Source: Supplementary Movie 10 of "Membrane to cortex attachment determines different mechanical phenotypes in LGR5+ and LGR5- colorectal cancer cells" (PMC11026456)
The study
The authors use patient-derived colorectal cancer organoids in which tdTomato is expressed from the endogenous LGR5 promoter, marking LGR5+ cancer stem cells. They compare mechanical properties of cells and multicellular clusters with different LGR5 levels, such as shape, adhesion and migration, and ask what underlies any differences.

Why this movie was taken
It is one of three example movies (clusters with low, medium and high LGR5 signal) from an endothelial assay. This one is the LGR5-high example. An organoid cluster was freed from its matrix and placed on a monolayer of human umbilical vein endothelial cells (HUVEC) grown on a collagen I-coated 3 kPa polyacrylamide gel. Red: LGR5+ cells (tdTomato). Green: HUVEC (label not specified). The grey background appears to be transmitted light. Single panel; imaging began 1 h after seeding, one frame every 40 min for 14 h; clock in hours:minutes. Scale bar 50 µm.

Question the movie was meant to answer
How do the cancer cluster and the endothelial monolayer beneath and around it behave over time, and does either change?

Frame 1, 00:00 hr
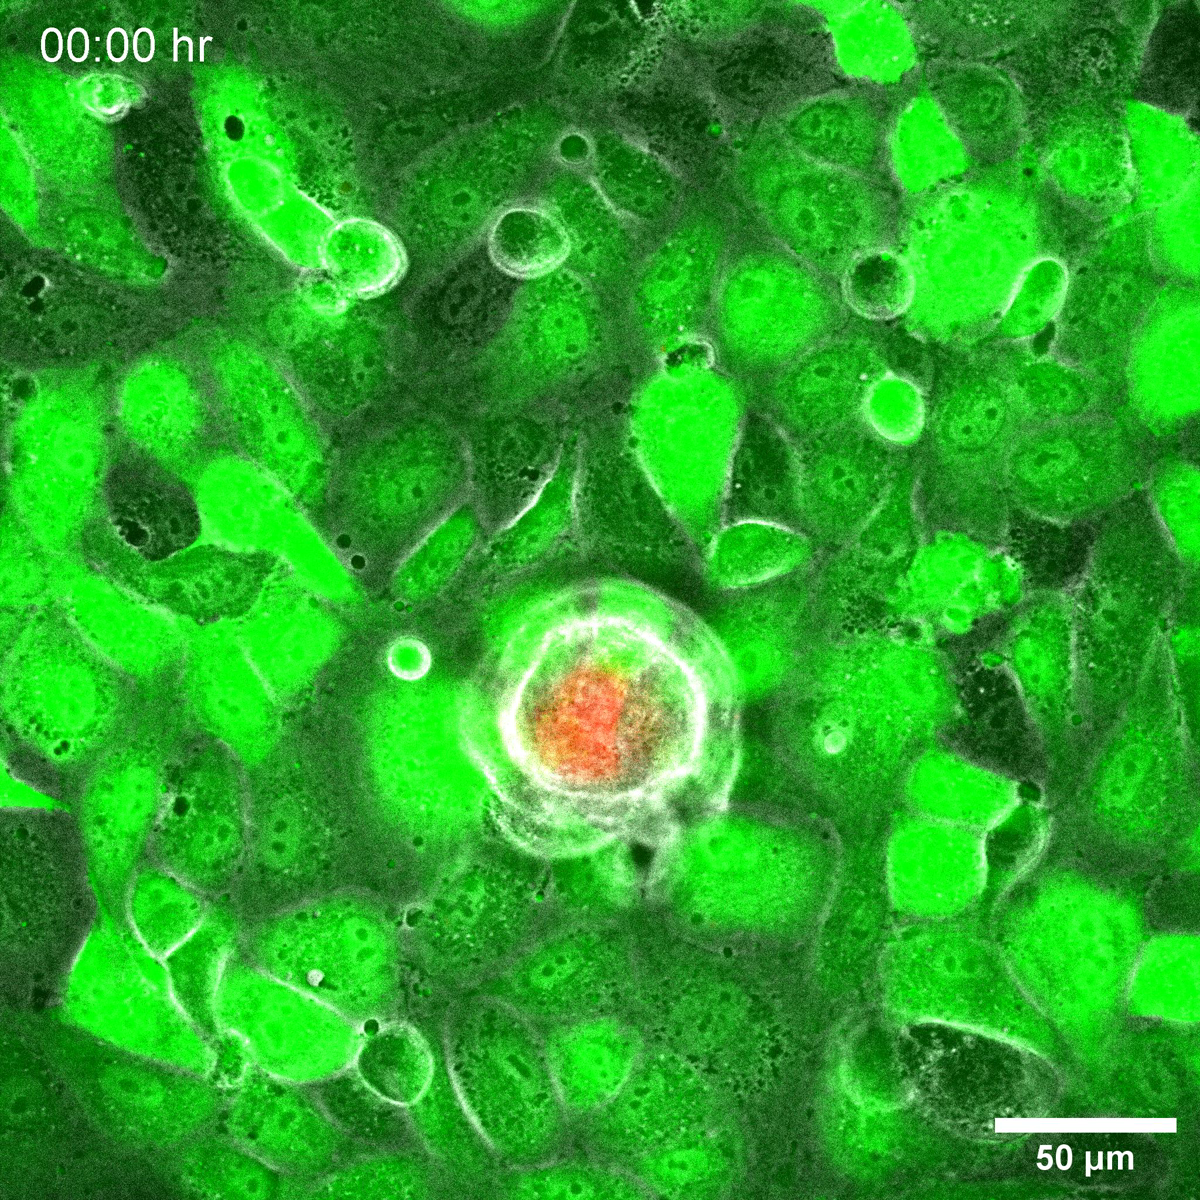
The system is a simplified model of the arrest and invasion steps of metastasis: a colorectal cancer cluster resting on an endothelial sheet. HUVEC normally hold such a sheet together through VE-cadherin junctions and grip the collagen I below through integrins, forming a barrier. To reach that collagen, tumour cells must adhere to the endothelium and then open its junctions or displace its cells. Whether they do depends on the balance between cohesion within the cluster (E-cadherin adhesion and cortical tension in epithelia generally) and its adhesion to what lies beneath. tdTomato reports LGR5 promoter activity, a Wnt-responsive stem-cell programme, so the experiment asks how a cluster rich in that signal fares.

One hour after seeding, the cluster is still compact and has not spread. Its bright-rimmed body is about 55 µm across, inside a paler skirt about 79 µm wide; the strong phase halo indicates a tall, rounded body. Most important, HUVEC label shows through most of the body's footprint, so endothelium still lies beneath it: the tumour sits on the sheet, not in it. Only a spot about 12 µm wide near the centre is almost free of label, and it could be a weakly labelled cell or a first foothold. tdTomato is strongest in part of the interior, suggesting LGR5 expression differs among cells, although thickness and focus also affect this. Around the cluster the HUVEC are nearly continuous. Their label varies greatly between cells, so dim patches need not be gaps. Scattered rounded cells and one blebbing cell show baseline stress or death, probably independent of the tumour.

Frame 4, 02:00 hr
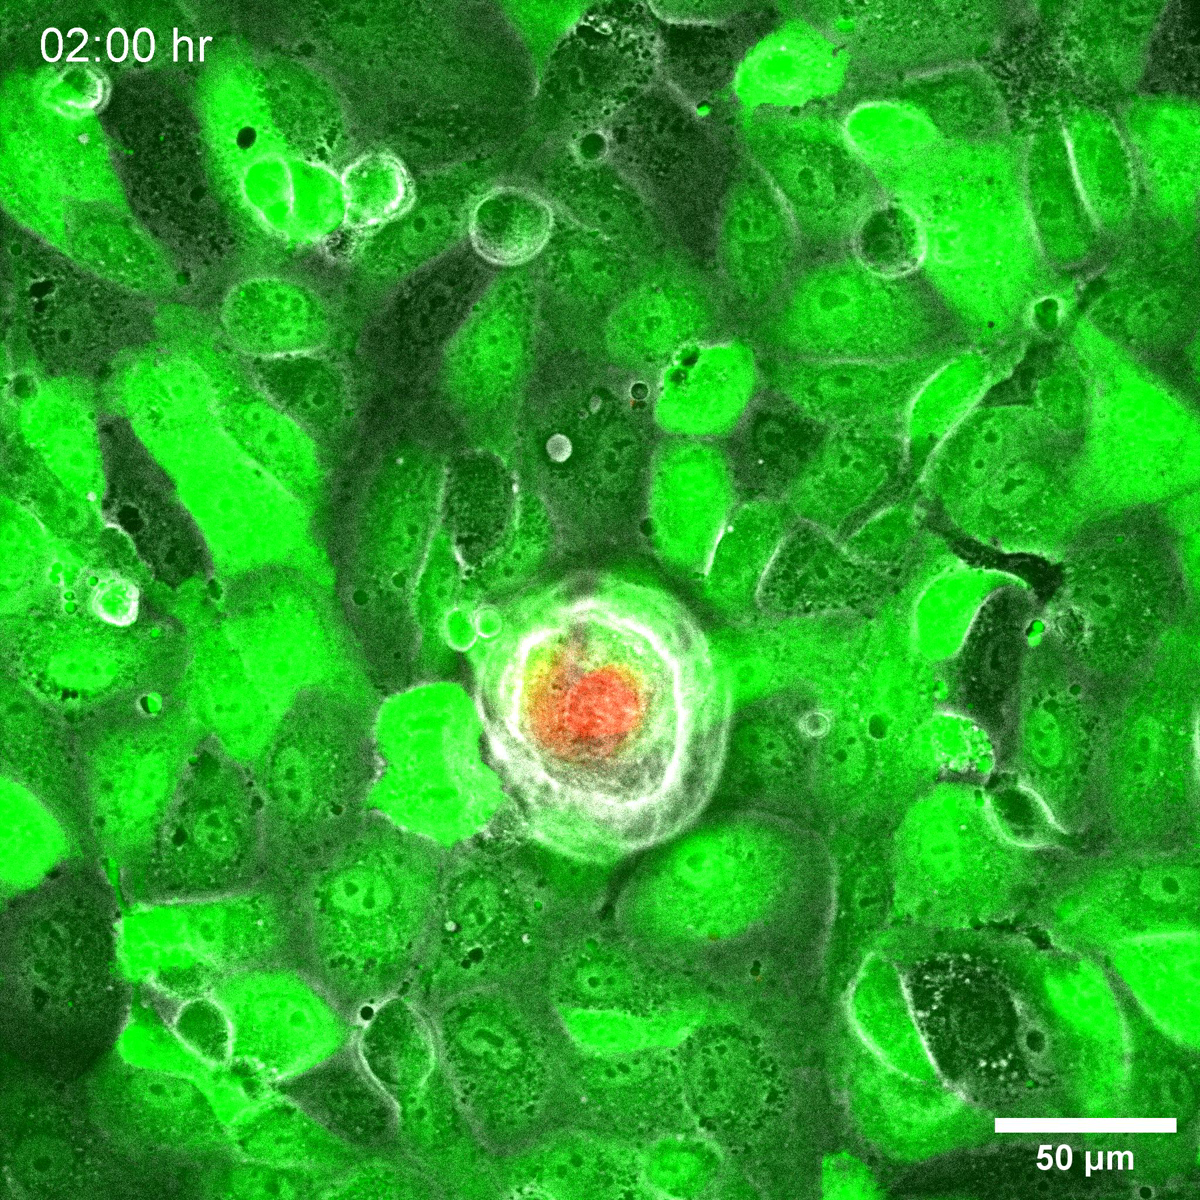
The cluster is probably making its first breach in the endothelium beneath it. HUVEC label, which showed through most of the cluster's footprint at the start, has by 02:00 fallen to the lowest level in the field in a single patch about 20 µm wide near its centre. The brightest tdTomato occupies the same patch, as a rounded, roughly cell-sized area with a sharp outline. One or a few LGR5+ cells have therefore probably wedged down between HUVEC, although a weakly labelled HUVEC there cannot yet be excluded. The sheet around the cluster stays in focus, so refocusing does not explain the change, and new LGR5 transcription is not needed. Uveal melanoma cells likewise insert between endothelial cells at their junctions (PMC4266671). Seen from outside, nothing has spread: the cluster remains a tall, haloed dome of about the same diameter, held by its own cohesion, and HUVEC still underlie its overhanging margin.

The wider endothelium is active. HUVEC slide past one another and change shape, and by 02:00 narrow, dark strips separate some cells well away from the cluster. They could be junctions pulled apart by contractile cells or thin, weakly labelled cells; their distance argues against direct displacement by the tumour. Next to the cluster, one strongly labelled endothelial cell now has a sharp, ragged outline, suggesting partial retraction, but neighbouring cells still reach the cluster's edge.

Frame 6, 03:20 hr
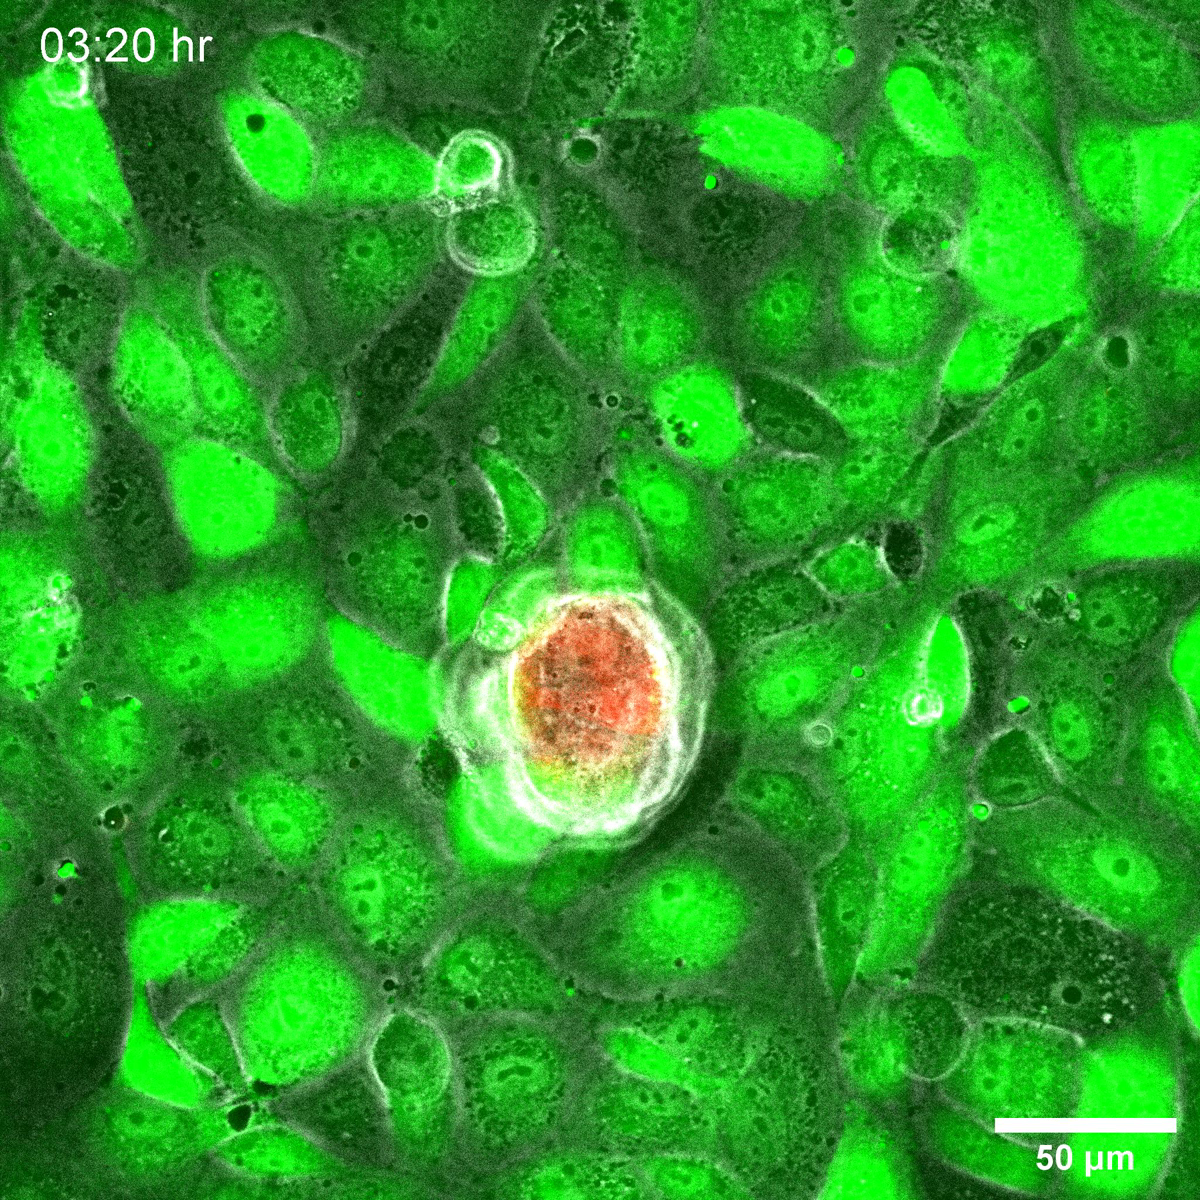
The cluster is settling into the endothelium from below while staying cohesive. The area beneath it that lacks HUVEC label grows from about 24 µm across at 02:40 to about 32 µm at 03:20, and its edge becomes clean. Within that opening tdTomato fills an oval with sharp internal texture and visible cell boundaries. The HUVEC outside are as sharply focused as before, so tumour cells have probably come down to the level of the sheet; new transcription is not needed to explain the larger signal. Ovarian cancer and endometriosis spheroids similarly attach to a mesothelial layer and push it aside (PMC12110144). Whether the HUVEC here are pushed aside, thinned or lost cannot be told from above. They still lie under the cluster's overhang, where their label rings the opening. The cluster's rim has become lobed, with a pale skirt on one side that could be early tumour-cell protrusions or endothelial cells against its flank. No tumour cell has left the cluster.

Around the cluster the endothelium remodels but stays closed: strongly labelled HUVEC taper toward or lie against its edge, so the earlier retraction there has not become a clearing beside it. A small dark spot between two of them may be a gap or a dim cell. Away from the cluster, the dark strips shorten as neighbours close in, and one becomes a compact dark body, so it was a narrow, weakly labelled cell.

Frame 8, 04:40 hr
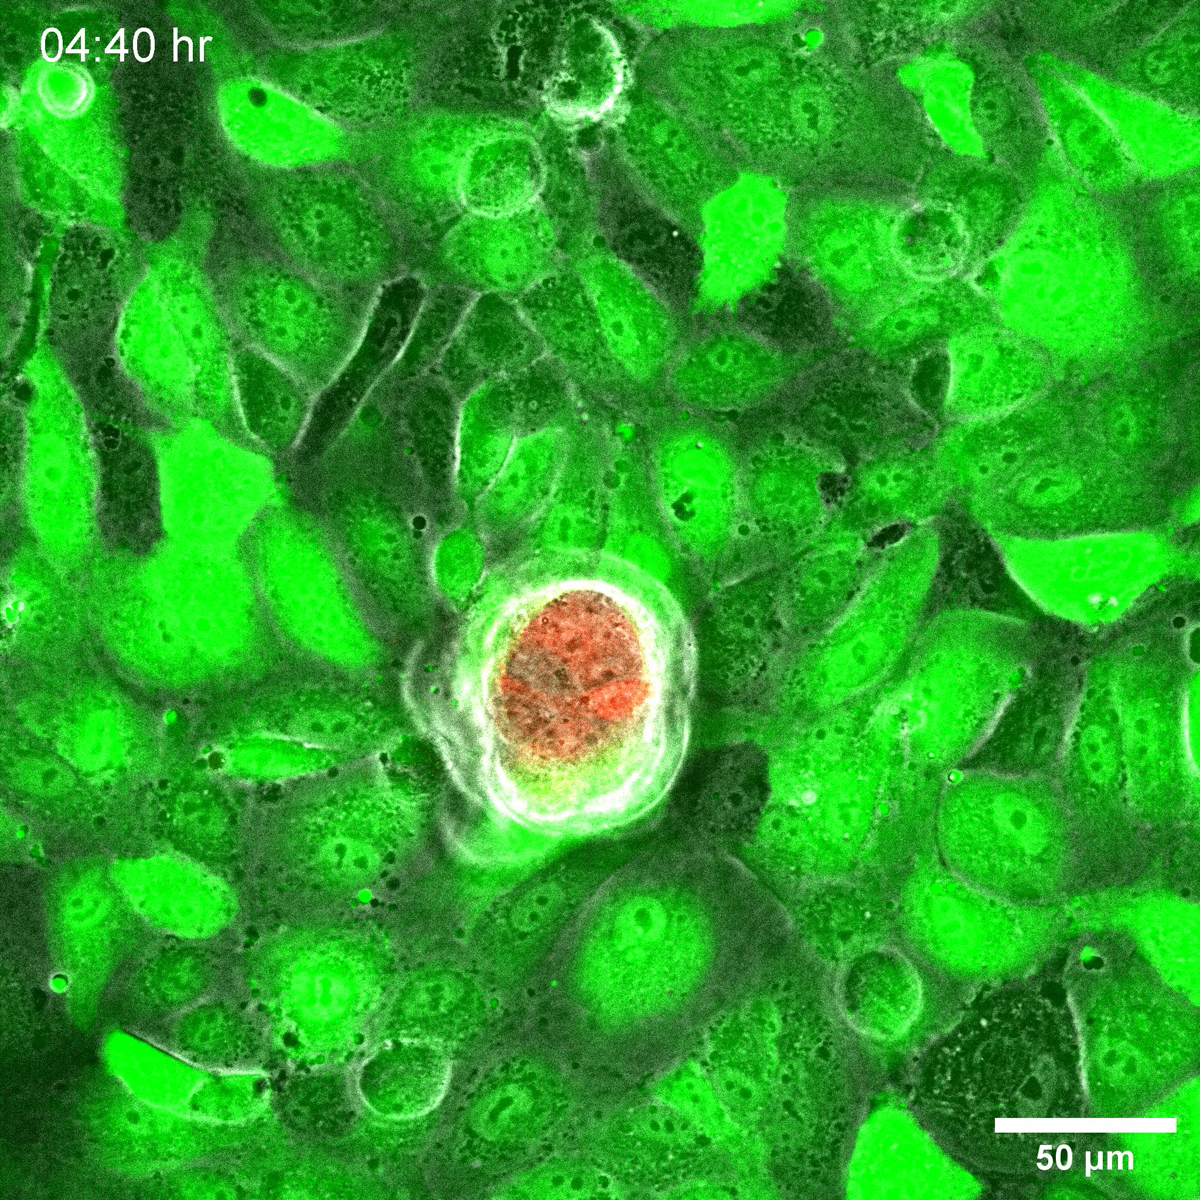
The cluster keeps widening its foothold in the endothelium. The label-free opening beneath it barely changes by 04:00, then grows to about 38 µm across by 04:40, slower than in the previous interval but not stalled. tdTomato-bearing cells with sharp boundaries fill it completely, so tumour cells rather than bare collagen probably occupy the opening. Seen from outside little changes: the bright phase rim stays thick and slightly rounder, and the pale skirt persists without advancing. The cluster is therefore spreading at its hidden base while cohesion keeps the tall body rounded above it, and HUVEC still reach beneath the overhanging rim. Patches of stronger tdTomato change shape and position inside, which suggests that its cells rearrange as the base widens.

The HUVEC keep exchanging neighbours. One strongly labelled cell that still touched the cluster at 04:00 has pulled back by 04:40, but dimmer endothelium occupies the space. A dark, cell-sized patch on the opposite flank has faint texture, so it is more likely a weakly labelled cell than a clearing. Farther away, one apparent cleft rounds into a granular cell and is then squeezed into a wedge, while another cell shortens to a spiky edge, probably retraction fibres. Those distant changes look like ordinary endothelial motility; the tumour-associated opening is confined to the area under the cluster.

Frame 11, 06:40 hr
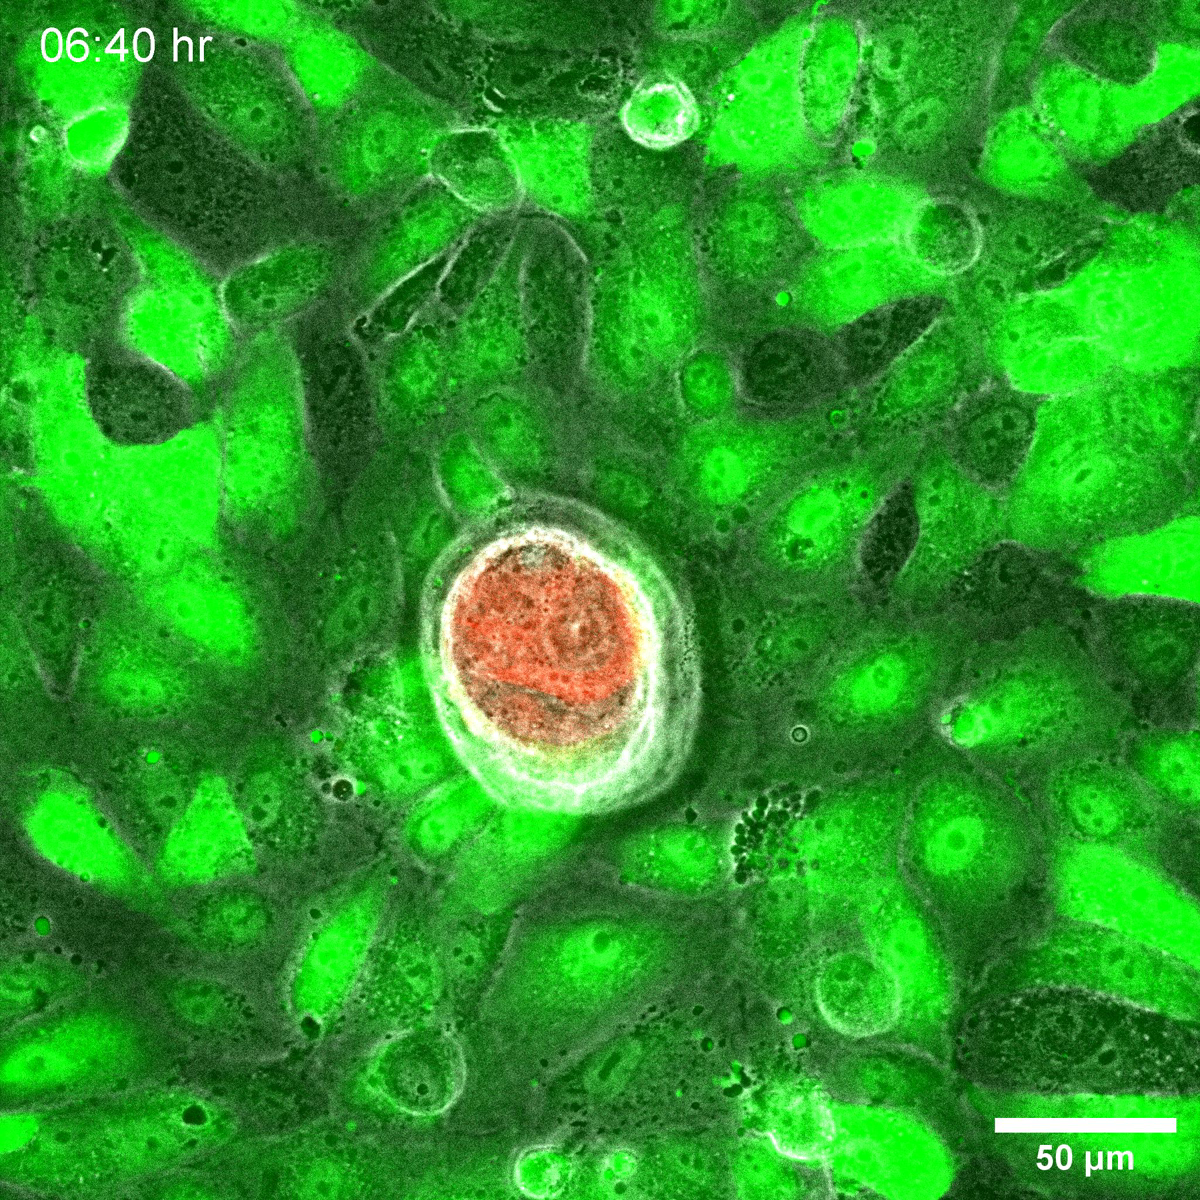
The cluster is steadily replacing the endothelium beneath it. The opening free of HUVEC label widens at every step, from about 38 µm across at 04:40 to 42, 46 and then 53 µm at 06:40, roughly doubling in area. LGR5+ cells fill it, their area growing from about 45 by 60 to 58 by 64 µm. The outer contour widens far less and the bright rim thins, so tumour cells are probably moving down and outward under the cluster's own overhang, flattening it from the base. The opening now reaches almost to the rim, so little endothelium remains underneath. Curved seams inside suggest cells still packed together, so the cluster invades the sheet as a cohesive unit. A small granular bulge with some tdTomato appears on one flank at 05:20, still bulges at 06:00 and is gone by 06:40, more like a bleb or shed debris than an escaping cell. The lobed part of the skirt has also gone, leaving a smoother, thinner ring, so it was not a lasting outgrowth.

Endothelium still abuts the cluster all round, and the dark patch on its flank has been filled. A nearby clump of dark granules is probably vacuoles or cell debris. Farther away, the squeezed dark cell rounds, then elongates with visible internal texture, supporting weak labelling rather than a hole.

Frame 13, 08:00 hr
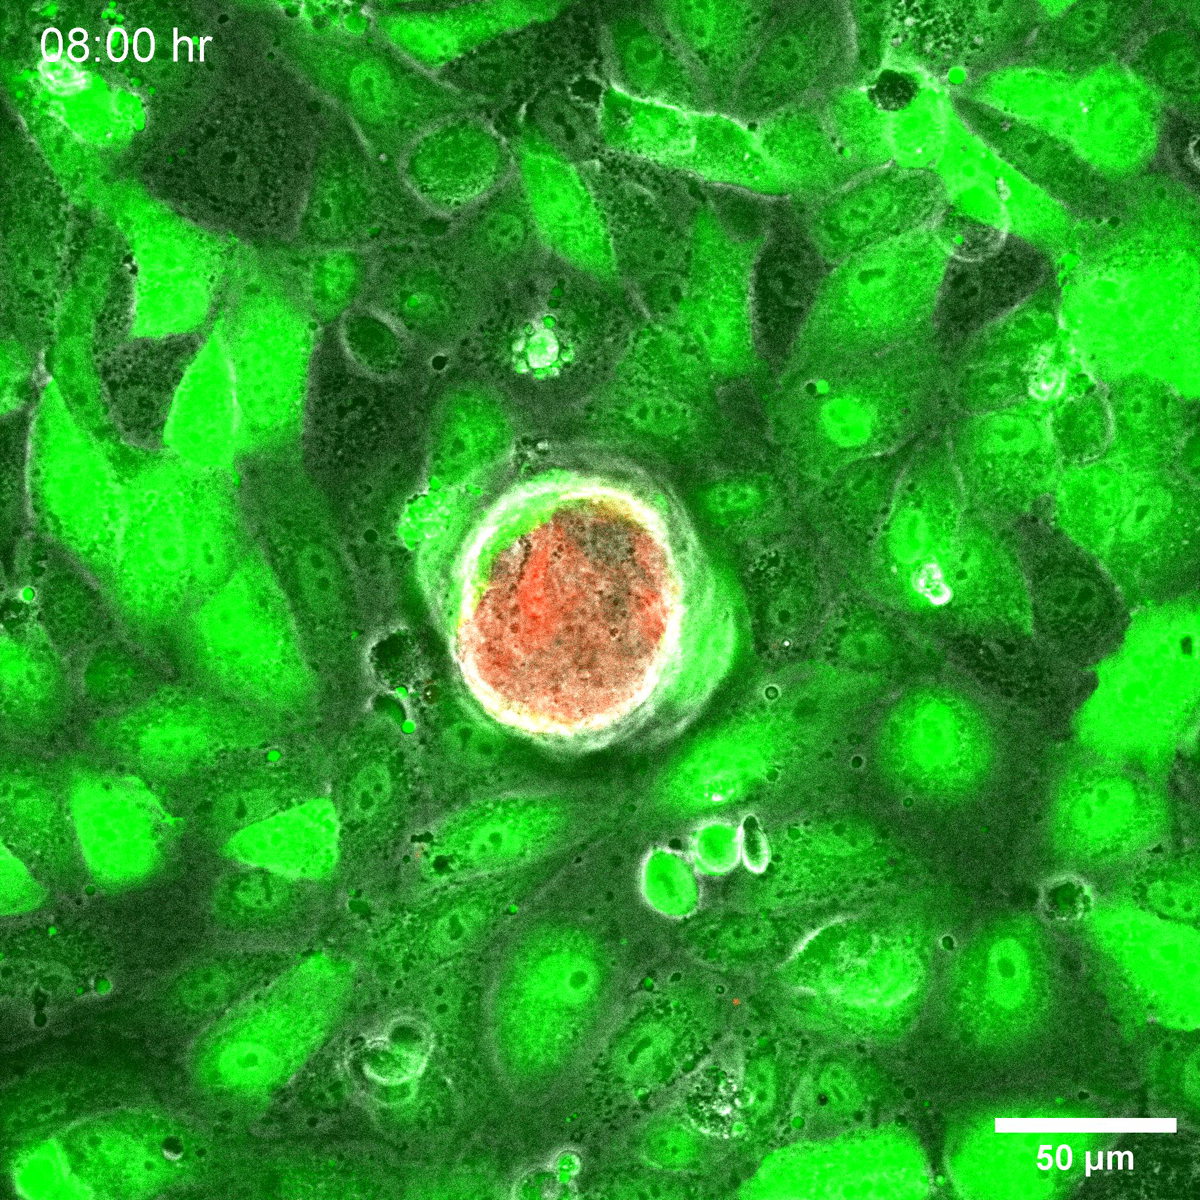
The cluster pauses in its advance while its cells rearrange. The opening in the HUVEC beneath it stays near 55 µm across from 07:20 to 08:00, and the LGR5+ area that fills it also stays about the same size. The curved internal seams seen at 06:40 have faded by 08:00, and tdTomato has become patchier; cells repacking would explain this without loss of LGR5 expression. The breach does not reseal during the pause, so HUVEC are not reclaiming the space.

Endothelial cells are now confined to the margin. A crescent of HUVEC label lies between the opening and the bright rim, so some endothelium still extends under the overhang there. On another flank, label swells outward as a blurred, phase-bright bulge, perhaps HUVEC piled against or riding up the cluster's side, although out-of-focus light could mimic that. One lumpy, labelled HUVEC beside it may be blebbing. Outside the cluster the sheet still abuts it, without an uncovered border.

Elsewhere the sheet turns over. The narrow dark strips near the cluster have disappeared by 07:20 as neighbours fill in. A distant cell blebs and persists as rounded fragments, probably apoptotic. Two smooth, rounded HUVEC appear together at 08:00, either new daughters or detaching cells. The dark granule clump shrinks and disperses, favouring debris.

